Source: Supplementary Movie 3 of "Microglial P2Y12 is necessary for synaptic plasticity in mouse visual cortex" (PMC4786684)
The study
The authors ask whether microglia, the brain's resident immune cells, take part in experience-dependent plasticity in the visual cortex of adolescent mice. They test P2Y12, a purinergic receptor sensitive to ADP and, within the brain, selectively expressed by microglia, using knockout mice and drugs.

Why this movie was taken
It is a check of the P2Y12 knockout, using a small laser injury in the cortex of a living, anaesthetised mouse. Microglia express GFP (green; CX3CR1-GFP reporter crossed to P2Y12 knockout). In these ablation experiments blood vessels were labelled with injected rhodamine dextran (red), to check that the laser did not damage them. Single view, in vivo two-photon imaging, shown as projections of z-stacks. The injury was made by a 3–4 s point scan at 780 nm. The caption says one image every 5 min for 1 h, but the file has 18 frames, so exact frame times are unsure. No clock or scale bar is visible in the frames supplied.

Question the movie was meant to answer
How, if at all, do microglia lacking P2Y12 respond to a nearby laser injury over about an hour?

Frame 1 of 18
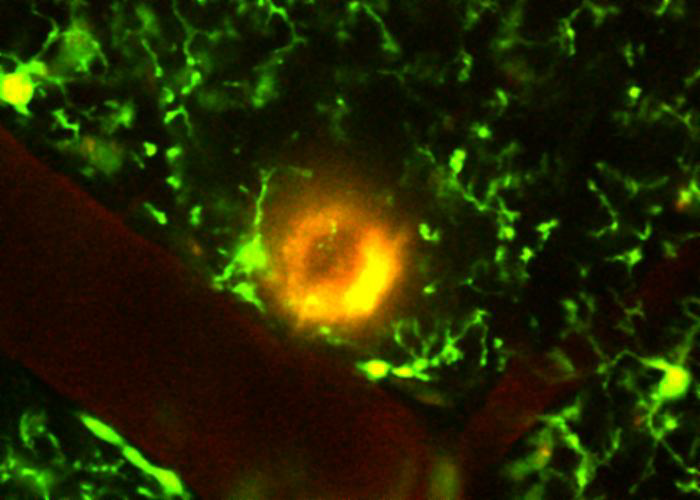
Microglia tile this patch of visual cortex, each with a small GFP-bright soma and thin branched processes. In healthy cortex these processes constantly extend and retract, surveying the tissue. When cells are damaged they spill ATP, which ectoenzymes convert to ADP. In wild-type mice, P2Y12 senses that ADP through Gi signalling, and nearby microglia send processes straight to the wound within minutes, walling it off while their somata mostly stay put. These microglia lack P2Y12, so the movie asks how much of that directed response survives without it.

The laser has already injured the tissue. The lesion is a glowing ring around a dimmer core, bright in both channels, so it is probably autofluorescence of heat-damaged tissue rather than GFP or leaked dextran alone. The large vessel beside it keeps sharp edges with dextran inside, with no obvious plume, which argues against a major bleed. One microglia lies against the lesion, its long process running past the rim rather than into it, and another branches just below. Elongated GFP cells along the vessel are probably perivascular macrophages or vessel-associated microglia. Elsewhere, processes point in many directions and none yet form a converging front, so this is the baseline for judging any later approach.

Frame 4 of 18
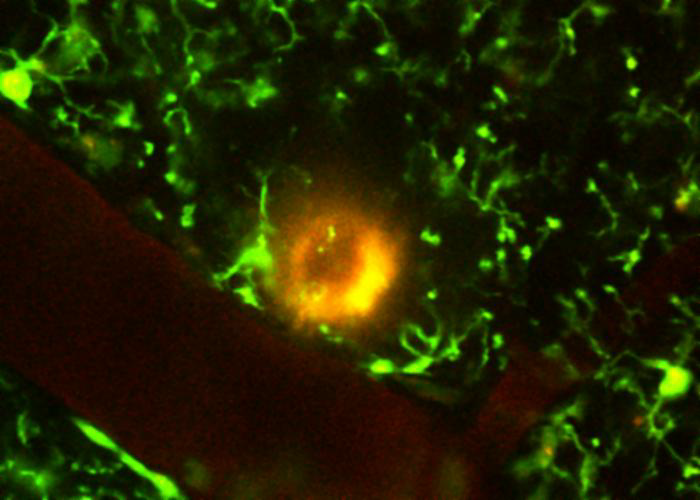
The knockout microglia are still moving their processes, but the movement has not become a coordinated advance on the wound. Below the lesion, the branched cell's fine twigs have reorganised into fewer, thicker, curving arms. The cell against the rim keeps its soma in place and thickens the base of its long process, with small sprouts on the lesion side, while the thin side branch arching over the injury fades, through retraction or a shift in depth. Farther out, individual tips swell or shift locally, and the sparsely occupied zone around the lesion stays open.

So actin-driven remodelling works without P2Y12, and what seems to be missing is directional steering by ADP. If frames are about 5 min apart, wild-type processes would typically be well on their way by now. The local changes may be ordinary surveillance or a weak response through other damage cues. The lesion's glow dims slightly without spreading and the vessel stays sharply bounded, so a growing bleed is unlikely to explain the poor approach.

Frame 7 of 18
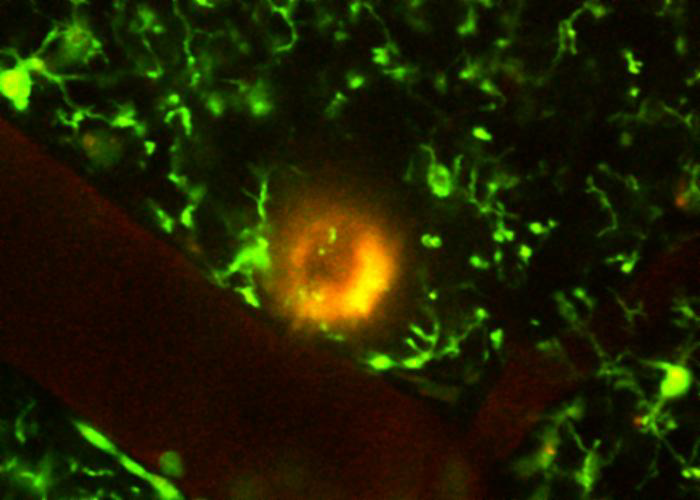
Without P2Y12, the microglia keep remodelling, but still send no converging front to the wound. The clearest change is local: beyond the upper rim, a diffuse GFP patch sharpens into a compact ring around a dark centre, still joined to a thin process, while a neighbouring bulbous tip shrinks to a thin twig. The ring resembles a phagocytic cup or large vacuole, but a process ending that swells and folds is at least as likely; in other P2Y12-knockout mice, process tips broaden as they approach an injury (PMC7769883). It stays outside the rim.

The branched cell below the lesion loses its loops and keeps shorter, stubby arms, and the rim cell's soma holds its place. Net process movement, flat at first, now turns weakly inward. The motile machinery therefore still runs, which fits weakened guidance rather than lost movement.

One round GFP cell reaches the far wall of the large vessel, brightens there and turns back along it, covering no more than about a cell diameter per frame. It is probably a CX3CR1-positive monocyte crawling on the endothelium, although a projection cannot prove that it is inside the vessel. Nothing shows it entering the tissue.

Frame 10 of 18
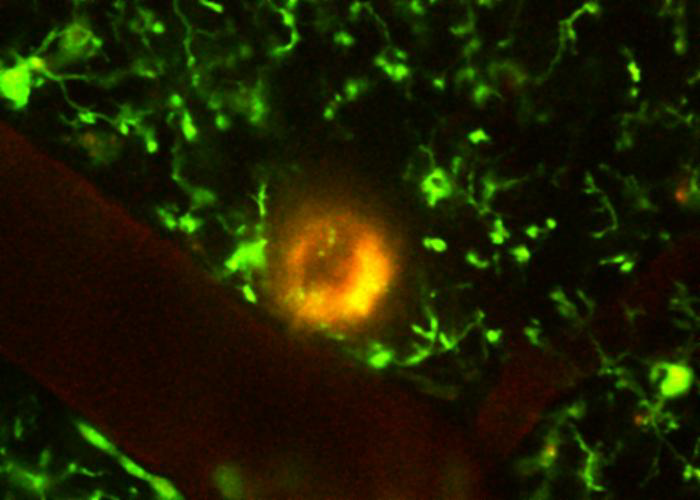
The knockout microglia are still active, but their processes have not closed in on the wound, so the failure now looks sustained rather than a brief delay. The cell against the rim draws its soma region into a more compact mass while its long process thins and still runs past the injury. Below the lesion, the branched cell rounds up its bulb beside the vessel, sprouts short twigs from its lesion-facing side and rearranges its other arms. Small specks inside the core stay fixed, probably debris rather than invading processes.

The ring beyond the upper rim persists, opening into a rounder, thicker-walled loop that grows a short tail. That makes a passing depth shift less likely; a cup, a vacuole or a folded process ending remain possible, and neither cargo nor uptake is shown.

Two round GFP cells now share the large vessel's far wall. The first continues along it and fades from view, while a second appears farther along and moves off the wall, across the vessel. Both move in small, continuous steps, which fits monocytes crawling on the endothelium rather than cells carried by the blood. Neither visibly enters the tissue.

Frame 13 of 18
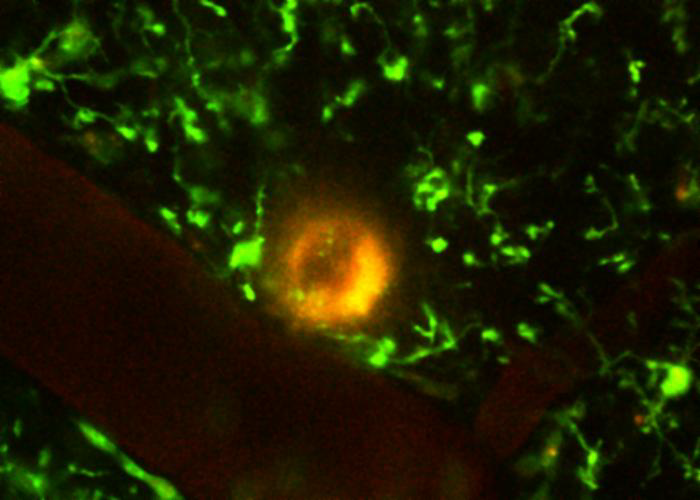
Without P2Y12, the microglia still build no converging front, but several processes now edge toward the wound. The cell below the lesion extends a thin arm from its bulb along the vessel-side edge of the wound, where only faint fragments lay before; it becomes nearly continuous and reaches the underside of the rim. Residual sensing of other damage cues could guide it, but chance surveillance along the vessel is also possible. The core specks stay put.

The ring beyond the upper rim gains a second lobe, then becomes a cluster of small loops whose lesion-facing edge advances slightly, still well short of the rim. This weakens the single-cup reading: repeated membrane folding at a broadened process ending, or several vacuoles, fits better, and uptake remains unproven. The rim cell's soma smooths and compacts without moving, while a small bulb appears beside it, away from the wound.

The second round GFP cell keeps moving steadily across the large vessel toward the lesion side, about one cell diameter per frame, and dims as it goes, probably by leaving the best-focused depth. Such a slow, unbroken path fits a monocyte crawling over the vessel wall, not one carried by flow.

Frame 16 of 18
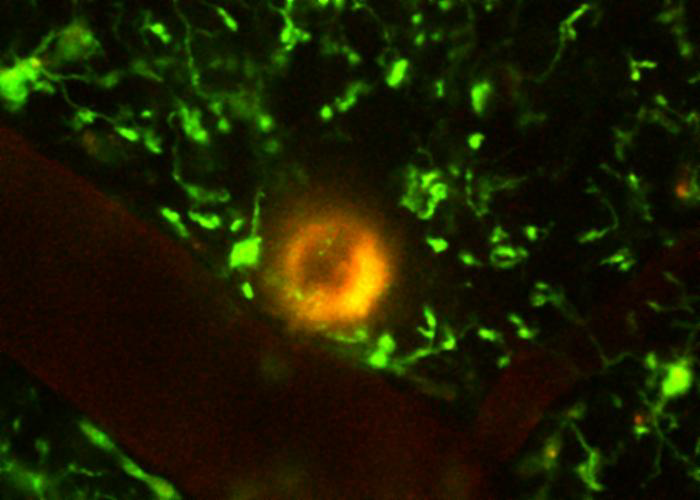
The knockout microglia are still remodelling late in the series but have not enclosed the wound. The arm below the lesion breaks away from its bulb: the link between them fades, leaving a thickened, bright-tipped piece under the rim with a narrow gap behind it. That weakens the case for a sustained, guided approach by this cell.

The loop cluster beyond the upper rim opens into a broader, ragged lattice, whose edge creeps further toward the lesion. Farther from the wound, another process also closes into a flattened ring. Loop-making is therefore not confined to one site, so repeated process folding or bulbous, vacuole-like endings now seem likelier than a single phagocytic cup; uptake is still not shown.

On the far side of the rim cell, a neighbour's diffuse process ending lengthens toward that cell, and so toward the injury, and curls at its tip; another ending below it flattens and stretches the same way. The rim cell's soma stays put. Steering toward the damage is thus weak and slow rather than absent, as in other P2Y12-knockout mice, where processes still moved toward an injury but converged poorly (PMC7769883).

The round GFP cell crossing the large vessel regains brightness as it nears the wall on the lesion side.

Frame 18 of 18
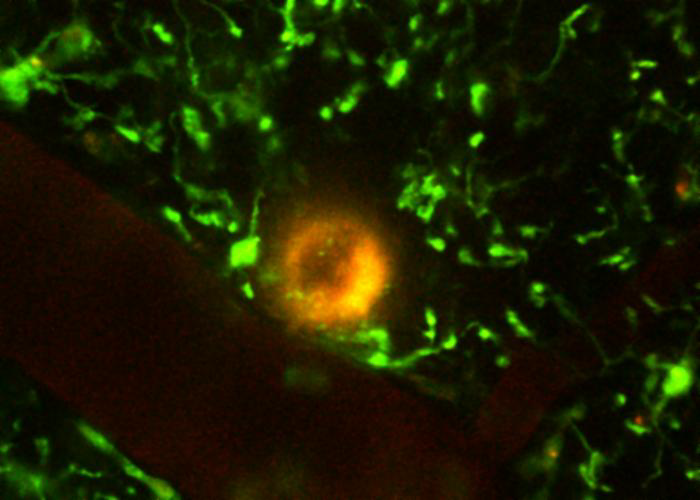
The series ends with the knockout microglia still remodelling and the wound still not enclosed. The cell below the lesion stretches its compact bulb upward, then bends it into a hooked arch that rejoins the detached piece under the rim, while its trailing process becomes thicker and more continuous. Contact at this site is therefore made, interrupted and remade, which favours repeated local probing over one brief touch; it doesn't spread around the rim. Weak sensing of other damage cues or chance surveillance could explain it.

Farther out, the flattened ring collapses into a bright swelling with a thin, looped tail, and a nearby tip stretches toward it. That fast turnover favours transient process folding over a stable phagosome. The lattice beyond the upper rim persists with little further advance, and the rim cell's soma stays put.

The round GFP cell in the large vessel comes up beside the wall nearest the lesion, and a second one now lies next to it. Injury signals on the endothelium could hold them there, but chance crawling is equally possible, and neither leaves the vessel.

Overall, motility survives without P2Y12, while steering is reduced to a slow, uneven inward creep. In the paper's saline-injected control movie, processes pack the rim by about the seventh image, so this field falls far short.

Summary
Surveying microglia normally find damage because injured cells release ATP, which is converted to ADP. Their P2Y12 receptors sense the ADP and steer processes toward its source. These knockout cells kept the motility but showed only weak, slow steering. In frame 1 the wound was already present, with branched microglia around it. By frames 4–7, twigs had retracted, thickened and regrown, and a ring-shaped ending had formed beyond the upper rim. It became a rounder loop by frame 10, a cluster by frame 13 and a ragged lattice by frame 16, while its lesion-facing edge closed over a third of the gap to the rim. The cell below the lesion reached the underside of the rim with one arm by frames 12–13, lost the link by frame 15, and remade it with a hooked arch in frame 18. No shared front formed, and the rim cell became compact in place. The large vessel stayed sharply bounded. Eighteen frames span about 85 min at 5-min intervals, or 1 h at about 3.5 min, so elapsed times are uncertain.

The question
Microglia lacking P2Y12 responded weakly, slowly and locally. They remodelled throughout, but did not converge on the wound or enclose it. Frames 1, 10 and 18 show this best: the zone above the lesion stays sparsely occupied, and the rim is never covered. On three sides there is limited approach: the arm below, the lattice creeping in beyond the upper rim, and a neighbour's processes lengthening toward the rim cell. Weak sensing of other cues or chance surveillance could explain these. In the paper's saline-injected control movie, by contrast, a dense front of process tips moves in from all sides and packs the rim by about the seventh image, 30 min. Other work found that P2Y12-knockout processes still move toward an injury, fail to converge at 30 min and resemble controls by 62 min (PMC7769883), so the defect may be slowed, inefficient steering rather than its loss. The movie clearly answers how these cells behaved in this field. It answers only partly whether P2Y12 loss is the cause, because it has one lesion beside a large vessel, no matched wild-type lesion and no pre-injury baseline.

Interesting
First, many fine twigs give way to short, thick or bulbous endings by frames 10–18, and the rim cell loses most of its branches. Bulbous tips also appear in the saline control's advancing front, so this may be an injury response that survives without P2Y12 while steering weakens; phototoxicity, or processes leaving the projected depth, could also contribute. Moderate confidence; test by tracing complete cells in uninjured and injured knockout and wild-type tissue, with other purinergic receptors blocked.

Second, the ring beyond the upper rim becomes a lattice (frames 7–18), while a more distant ring forms by frame 16 and collapses by frame 18. This is probably the folding of broadened process tips, as described in other knockout injuries (PMC7769883); vacuoles or attempted phagocytosis remain possible. The change is clear, but its meaning is uncertain; test with faster imaging, membrane and lysosome markers, and labelled debris.

Third, round GFP cells crawl along the large vessel. One reaches the far wall and turns back along it (frames 1–9); a second crosses from that wall to the lesion side (frames 8–18), where another lies beside it by the end. Steps of about one cell diameter per frame fit crawling monocytes, which can patrol endothelium with or against the flow (PMC5742122), rather than cells carried by blood. Low confidence that injury recruits them; test with CCR2 reporters, flow labelling and pre-injury counts.

